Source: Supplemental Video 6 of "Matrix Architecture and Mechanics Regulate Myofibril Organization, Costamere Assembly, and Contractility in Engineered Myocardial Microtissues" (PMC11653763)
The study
The authors seed purified cardiomyocytes derived from human induced pluripotent stem cells (about 100 per tissue) on synthetic dextran vinyl sulfone fibre matrices suspended between two flexible silicone posts. They vary fibre alignment, matrix stiffness and post stiffness separately and test tissue structure and function.

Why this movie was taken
It is part of the calcium handling tests. Tissues were loaded with the calcium-sensitive dye Cal520-AM (shown in grey, brighter when calcium rises) and imaged by epifluorescence at 37 °C. Three panels show three tissues, labelled by matrix stiffness: 0.68 kPa (left), 10.1 kPa (middle), 17.4 kPa (right). All have aligned fibres and soft posts (0.41 N/m). No drug treatment is mentioned. Cultures were normally studied at 7 days. Acquisition was at 65 frames per second, but no clock is printed and the file's frame timing is not stated. Whether the panels share the same brightness scaling is also not stated. Scale bar 100 µm.

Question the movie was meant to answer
What do the calcium signals look like over time in each tissue, and do they differ with matrix stiffness?

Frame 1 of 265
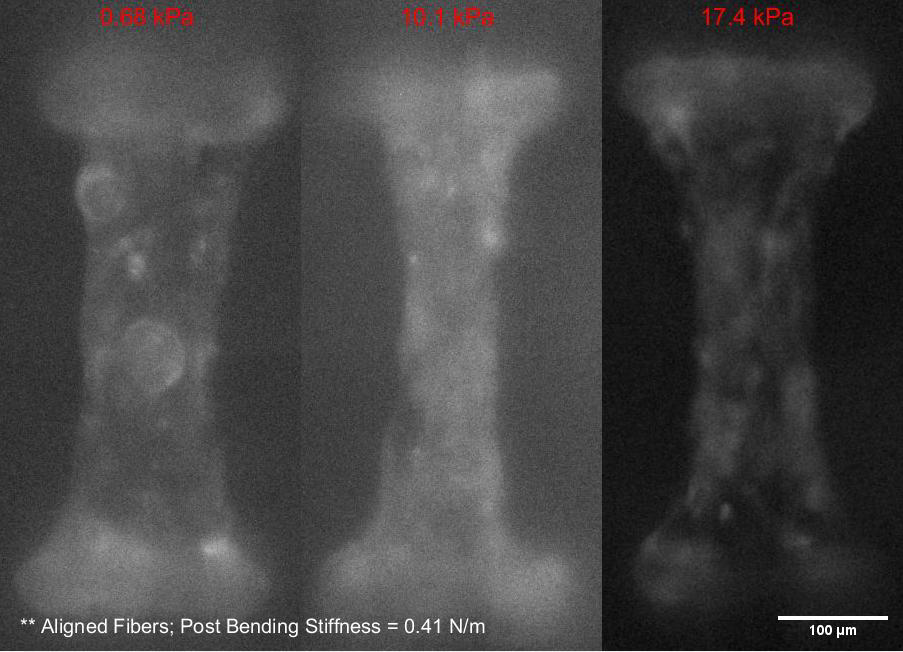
Each tissue is a miniature heart muscle: about 100 iPSC-derived cardiomyocytes spread along aligned dextran fibres, forming a strip anchored on two flexible posts. In such cells, an action potential opens L-type calcium channels, and the entering calcium triggers further release from the sarcoplasmic reticulum through ryanodine receptors. Calcium then binds troponin and the myofilaments shorten, pulling on matrix and posts, until SERCA and the sodium-calcium exchanger clear it. Gap junctions can pass excitation between cells so that the strip fires as one. Cal520 reports the cytosolic calcium step. With post stiffness and alignment fixed, the movie asks whether matrix stiffness changes the timing, uniformity or regularity of that cycle.

The three tissues open at different phases. The 10.1 kPa strip is high in calcium, near the top of a transient whose upstroke came before the movie: its muscle is evenly bright and its bright spots barely stand out. The 0.68 kPa strip is dim, fitting diastole, and the 17.4 kPa strands are also dim, probably late in recovery. Cells bridge both posts in every tissue. The 0.68 kPa tissue carries two rounded bodies with brighter rims, perhaps compacted cell clusters or fluid-filled structures, while the 17.4 kPa tissue shows dark gaps between cell-rich strands. Small bright spots could be stressed or dying cells holding high calcium, or simply concentrated dye. Because background and possibly scaling differ, brightness cannot rank calcium among the tissues.

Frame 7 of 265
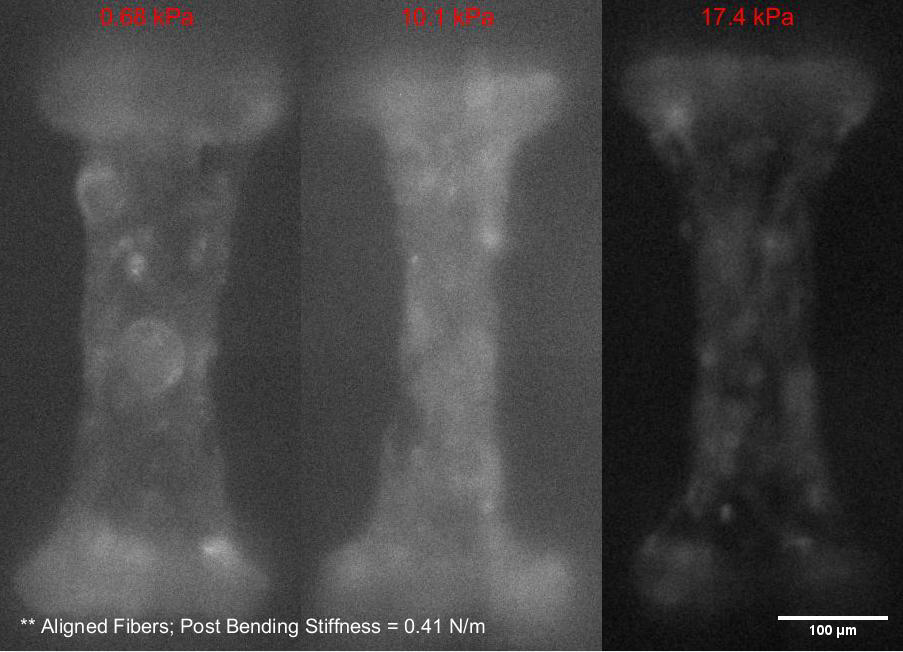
The 10.1 kPa tissue is in systole, at the end of a calcium plateau. Cal520 stays at its highest level along the strip until about frame 5, then begins a slight fall, as expected when ryanodine receptors close and removal by SERCA and the sodium-calcium exchanger overtakes release. Spots along the strip hold almost still, so a contraction already under way would be near its turning point and only later movement can reveal it.

The 17.4 kPa tissue dims steadily in all strands, the tail of calcium removal after a beat that began before the movie. The 0.68 kPa tissue stays diastolic, with no change until a barely detectable rise by frame 7 and no movement of its posts or edges.

The small bright spots persist without flashing, which fits static dye accumulation or chronically loaded cells rather than local calcium release. If each movie frame is one camera frame, this covers only about 0.09 s, far too short to compare stiffnesses.

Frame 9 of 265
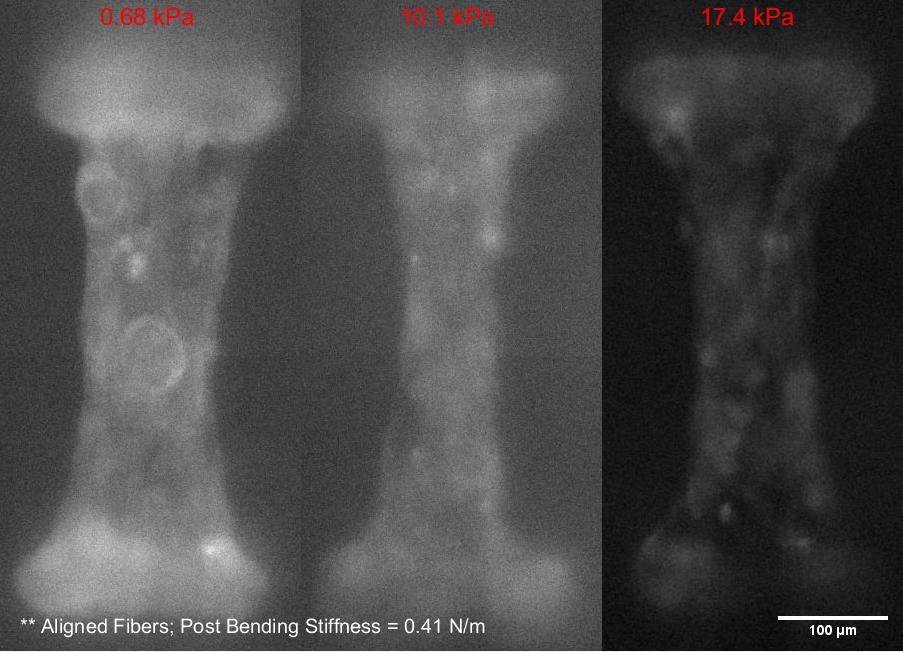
The 0.68 kPa tissue has fired: its cardiomyocytes are in the upstroke of a calcium transient. Cal520 rises by about a fifth of its eventual gain in frame 8 and about two thirds by frame 9, along the strip and at both post-anchored ends. The end nearer the smaller rounded body is slightly ahead in frame 8, by well under one frame. Near-synchronous release fits an action potential spreading rapidly through gap junctions, perhaps from that end, with L-type calcium entry triggering ryanodine receptors in each cell. If movie frames are camera frames, this took about 30 ms. The strip's edges have barely moved, as expected if calcium rise precedes appreciable shortening.

The interiors of the rounded bodies brighten less than the surrounding muscle, so they stand out mainly as rims. They may hold fluid or poorly responsive cells, though out-of-focus light limits that reading.

The 10.1 kPa strip leaves its plateau and begins the main fall of its transient, as SERCA and the exchanger overtake release. The 17.4 kPa strip changes little. Different phases of separately recorded tissues say nothing yet about a stiffness effect.

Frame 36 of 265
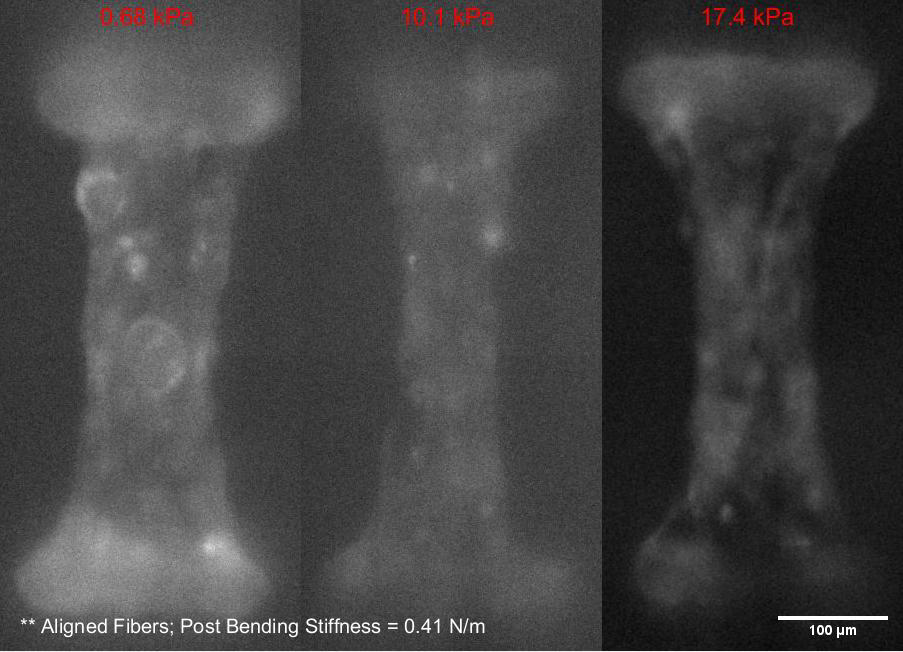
The 0.68 kPa tissue completes most of a calcium cycle. Cal520 rises steeply at first, creeps up along a plateau to about frame 23, then falls, half gone by about frame 33. The plateau suggests that calcium entry and release nearly balance removal during a long action potential, before ryanodine receptors close and SERCA and the sodium-calcium exchanger win. The muscle shortens: the bright spot at one post-anchored end moves about 8 µm toward mid-strip, furthest around frames 27-28, while the rounded body near the other post moves about 4.5 µm the opposite way. Both have largely returned by frame 36. This opposed movement, lagging the upstroke by about 18 frames, fits excitation-contraction coupling pulling on soft posts.

The 10.1 kPa tissue loses most of its calcium by about frame 20 and then levels off. Its two ends spread apart again by 3-4 µm each as it dims, so it too was contracted and now relaxes.

The 17.4 kPa tissue stays quiet until frame 34, then fires at frame 35. Its strands and post-anchored ends all brighten, so the dark gaps between strands do not prevent a tissue-wide response, probably because gap junctions link the strands elsewhere. One beat per tissue at most cannot yet show a stiffness effect.

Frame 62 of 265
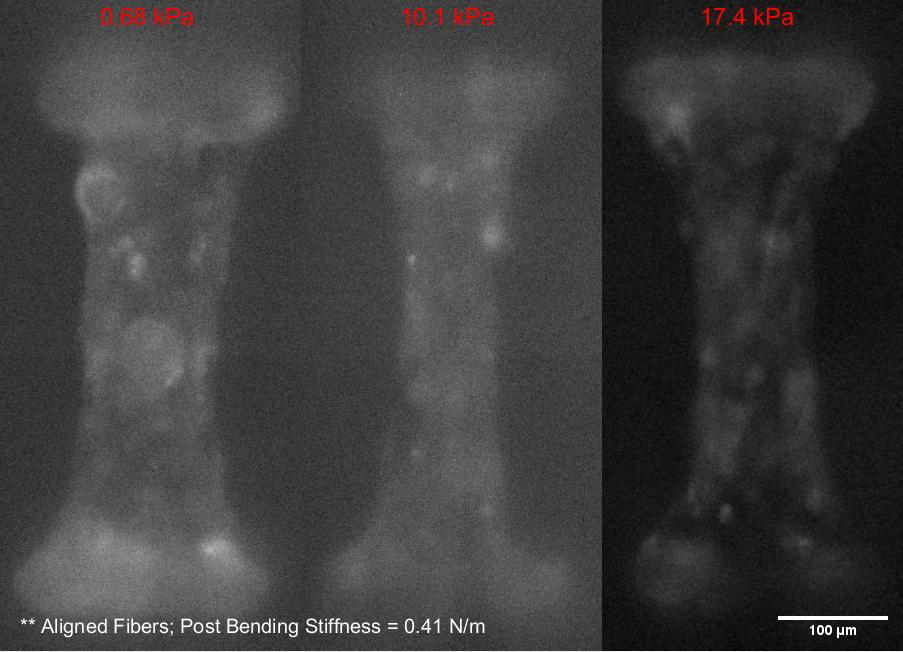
The 17.4 kPa tissue now completes its own transient: Cal520 holds a short plateau around frames 38-46, then fades in every strand and at both post-anchored ends, half gone by frame 51 and most of it by frame 58. The strands dim together, so recovery appears as coordinated as the upstroke, consistent with SERCA and the sodium-calcium exchanger clearing calcium after a shared action potential. The tissue also contracts a little: spots near its two posts move about 1.5 and 2.3 µm toward each other, furthest around frames 45-48, and are back by frame 58. Calcium therefore does engage the myofilaments here, with much less shortening than in the 0.68 kPa strip, possibly because stiff fibres resist it. A bright spot between strands stays lit while its neighbours fade, fitting trapped dye or a cell that is not cycling.

The 0.68 kPa tissue dims toward diastole and its ends settle back to rest. Its mid-strip rounded body now looks like a filled disc rather than a rim, because the surrounding muscle has dimmed more than its interior. Its interior therefore holds dye, which weakens the idea of a clear fluid space and favours less responsive cells.

The 10.1 kPa tissue stays diastolic until a slight rise in the last frame. Single transients cannot yet separate stiffness from tissue-to-tissue variation.

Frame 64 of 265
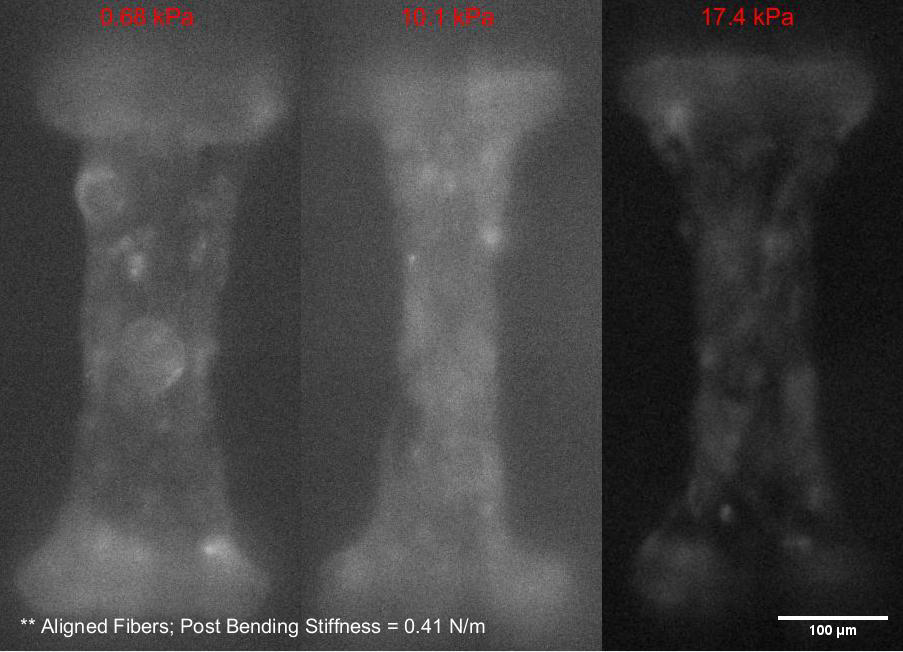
The 10.1 kPa tissue has now fired, the first upstroke it shows in this movie. Cal520 rises slightly in frame 62, strongly in frame 63 and again by frame 64 along the whole strip and at both post-anchored ends. No wavefront is resolved, which is unsurprising: in iPSC-cardiomyocyte monolayers, excitation at about 9 cm/s at 1 Hz (PMC7844414) would cross about 0.5 mm in less than one camera frame. Gap junctions probably spread the action potential, and calcium entry then triggers release from ryanodine receptors in each cell. The brightening just outside the strip is probably out-of-focus tissue light.

The strip's ends hold nearly still, again with calcium rising before visible shortening. The bright spots stand out less as the muscle around them brightens, so they probably cycle little. This firing follows the transient the tissue was finishing when the movie began, so it is beating repeatedly.

The 0.68 and 17.4 kPa tissues remain near diastole. All three stiffnesses support tissue-wide transients, but their timing offsets cannot be compared if the tissues were recorded separately.

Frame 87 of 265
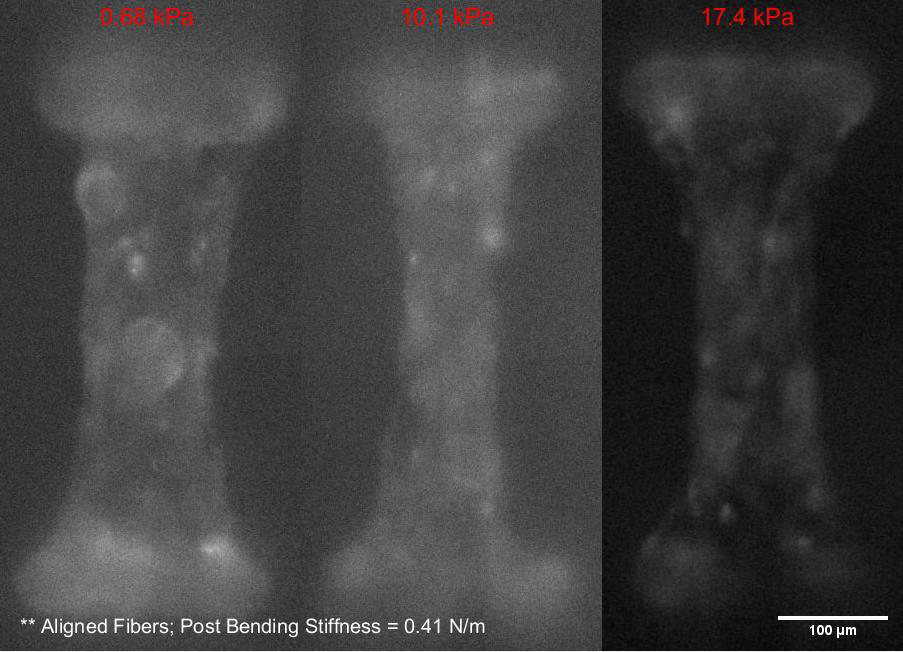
The 10.1 kPa tissue carries its transient through the peak and well into recovery. Cal520 climbs from the frame 64 upstroke to a maximum around frames 67-70, holds a slowly sagging plateau to about frame 79, then falls along the whole strip and at both post-anchored ends, half gone by frame 85. The cells dim together, fitting ryanodine receptor closure followed by SERCA and the sodium-calcium exchanger clearing calcium after a shared action potential. The muscle contracts with a delay: spots near the two posts approach each other by about 4 µm and 3.5 µm, furthest around frames 79-81, some 16-18 frames after the upstroke, and are about halfway back by frame 87. Edge spots also draw inward by 1-3 µm, so the strip narrows as it shortens. The bright spots stand out again as the muscle dims, supporting the view that they cycle little.

The 0.68 and 17.4 kPa tissues stay near diastole, the 17.4 kPa trace lifting slightly in the last frame. If movie frames are camera frames, the 0.68 kPa tissue has gone about 1.2 s since its upstroke, plausible for slow spontaneous pacing. Calcium stays above half its rise for about 24, 22 and 16 frames from softest to stiffest matrix, a difference so far seen in one beat each.

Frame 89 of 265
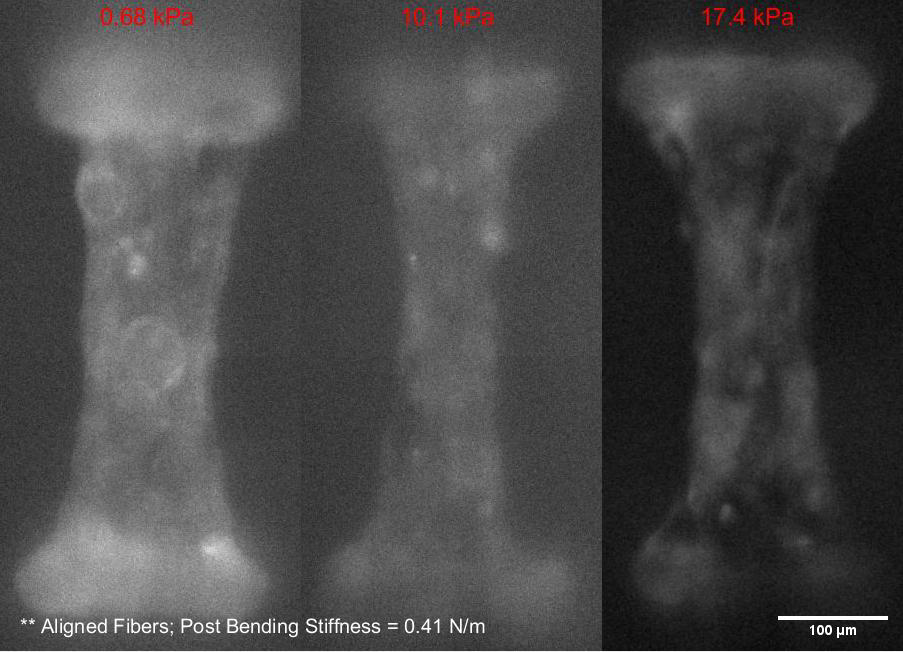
The 0.68 and 17.4 kPa tissues have both fired again. In the 17.4 kPa strands Cal520 has already made half its rise in frame 88 and most of it by frame 89; the 0.68 kPa strip rises faintly in frame 88 and clearly by 89. Both brighten along the strip and at the post-anchored ends. This again fits a gap-junction-spread action potential triggering ryanodine release in each cell, with little movement yet.

The 0.68 kPa tissue repeats after about 80 frames, the 17.4 kPa tissue after about 53. If movie frames are camera frames, that is about 1.2 s and 0.8 s. Their upstrokes were about 26 frames apart before and now fall within one frame, so no common rhythm drives them; probably each follows its own spontaneous pacemaking cells. One interval each cannot attribute the rate difference to stiffness.

In the 0.68 kPa tissue, the rounded bodies become rims again as muscle brightens around them, a second sign that their interiors respond less. The 10.1 kPa tissue keeps dimming as it clears calcium and finishes relaxing.

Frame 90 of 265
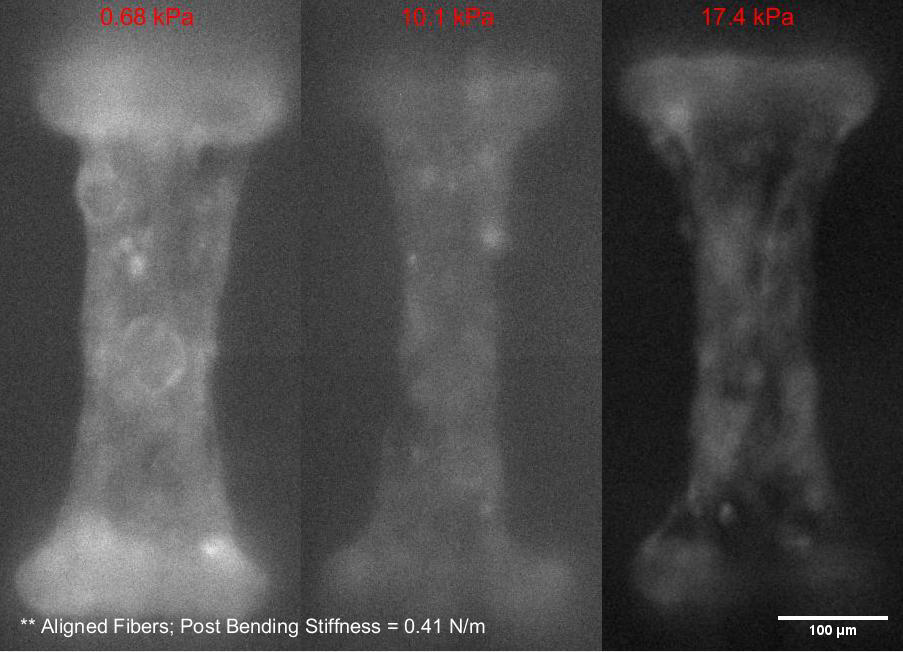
The 0.68 kPa tissue is still in the upstroke of its second transient. Cal520 brightens a little further along the strip and at both post-anchored ends, so release through ryanodine receptors, and probably continuing L-type entry, still outpaces removal by SERCA and the exchanger. If movie frames are camera frames, this is one 15 ms step. Its first transient also climbed for several frames before peaking, so a continued rise is expected. The strip's edges and the bright spot near one post hold their position, again placing calcium rise ahead of visible shortening.

The mid-strip rounded body shows a clearer rim. Its rim probably includes calcium-cycling cells wrapped around a less responsive interior, although sharper contrast against the interior could give the same look.

The 17.4 kPa strands stay bright with at most a slight further gain, and the 10.1 kPa strip stays dim late in recovery. One frame adds nothing on stiffness.

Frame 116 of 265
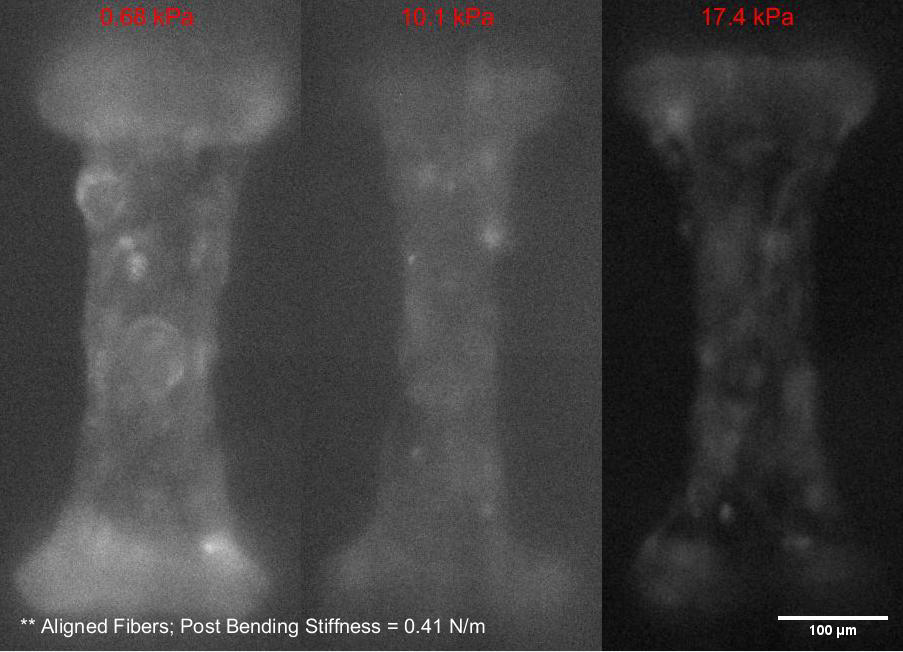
The 0.68 kPa and 17.4 kPa tissues run their second transients side by side but do not recover at the same pace. The 17.4 kPa strands peak around frames 91-98 and are half recovered by 103, losing most of their Cal520 rise by frame 107. The 0.68 kPa strip keeps climbing to about frame 102, is still bright at 107 and reaches half recovery only at 112. The longer plateau suggests a longer action potential or more prolonged release in the soft-matrix tissue, and slower SERCA and exchanger removal may add to it. The quicker rhythm of the 17.4 kPa tissue could also shorten its beat; two beats in one tissue each cannot assign the difference to stiffness.

Both tissues shorten. In the 0.68 kPa strip the bright spot near one post moves about 7-8 µm toward mid-strip, furthest around frame 107, while the opposite end moves about 4.5 µm toward it; most of this has reversed by frame 116. In the 17.4 kPa strip the ends approach by only about 1.5 and 2.4 µm, furthest around frames 98-101, and are back by 110. In each, movement lags the upstroke as in the first beat, which strengthens the case for excitation-contraction coupling over drift.

The 10.1 kPa tissue completes its recovery and rests near diastole, without firing again.

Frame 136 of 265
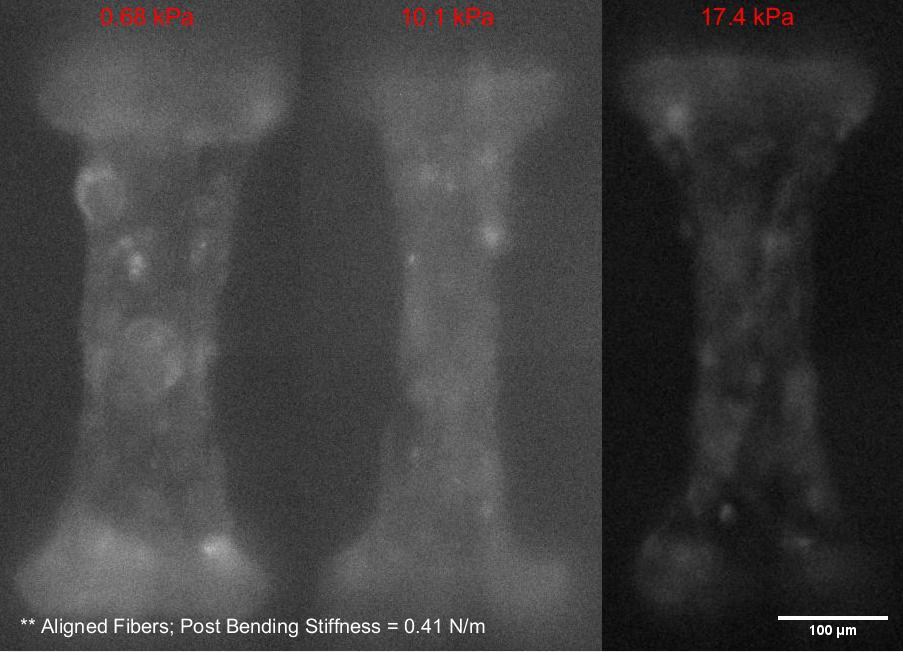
The 10.1 kPa tissue appears to be starting another transient. Its strip and post-anchored ends stay at diastole through frame 135, then Cal520 rises everywhere in frame 136 by roughly a quarter of the size of the previous beat, as ryanodine-receptor release triggered by a shared action potential would produce. The rise is still small, so later frames must confirm it. Its previous upstroke was at frame 63, giving an interval of about 73 frames, roughly 1.1 s if movie frames are camera frames. That falls between the single intervals of the softest tissue (about 80) and the stiffest (about 53), so the rhythm quickens in order of stiffness, though with only one interval per tissue.

The 0.68 kPa tissue finishes its second beat: Cal520 keeps fading gradually along the strip, the slow tail of SERCA and exchanger clearance, and the mid-strip body again looks filled as the surrounding muscle dims. The spot near its post slides back the last 2 µm and then holds still, completing relaxation.

The 17.4 kPa tissue rests near diastole without refiring.

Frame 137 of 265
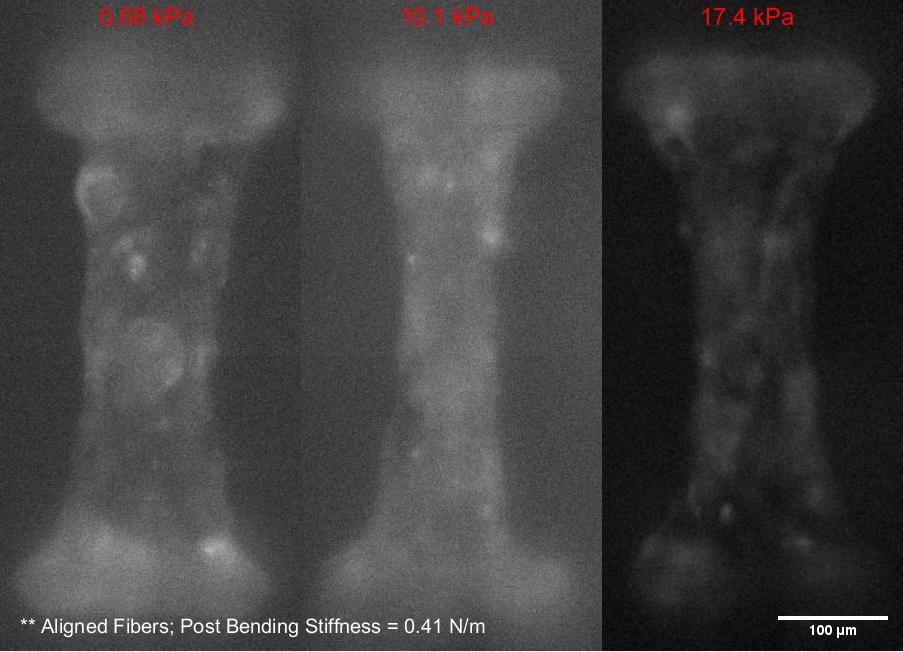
The 10.1 kPa tissue has fired its second transient, confirming the tentative call at frame 136. Cal520 rises again in a single frame along the whole strip and at both post-anchored ends, so calcium entry and ryanodine-receptor release now clearly outpace removal by SERCA and the exchanger. The strip stands out more sharply from its surroundings with no end visibly leading, as expected if gap junctions spread the action potential across the tissue within about a frame. The bright spots gain less than the muscle around them, as in the first beat, and they hold their positions, so no shortening is visible yet.

The interval from the first upstroke is about 73 frames, roughly 1.1 s if movie frames are camera frames. All three tissues have now repeated a tissue-wide transient, but one interval each cannot show whether their rhythms are regular.

The 0.68 and 17.4 kPa tissues stay near diastole.

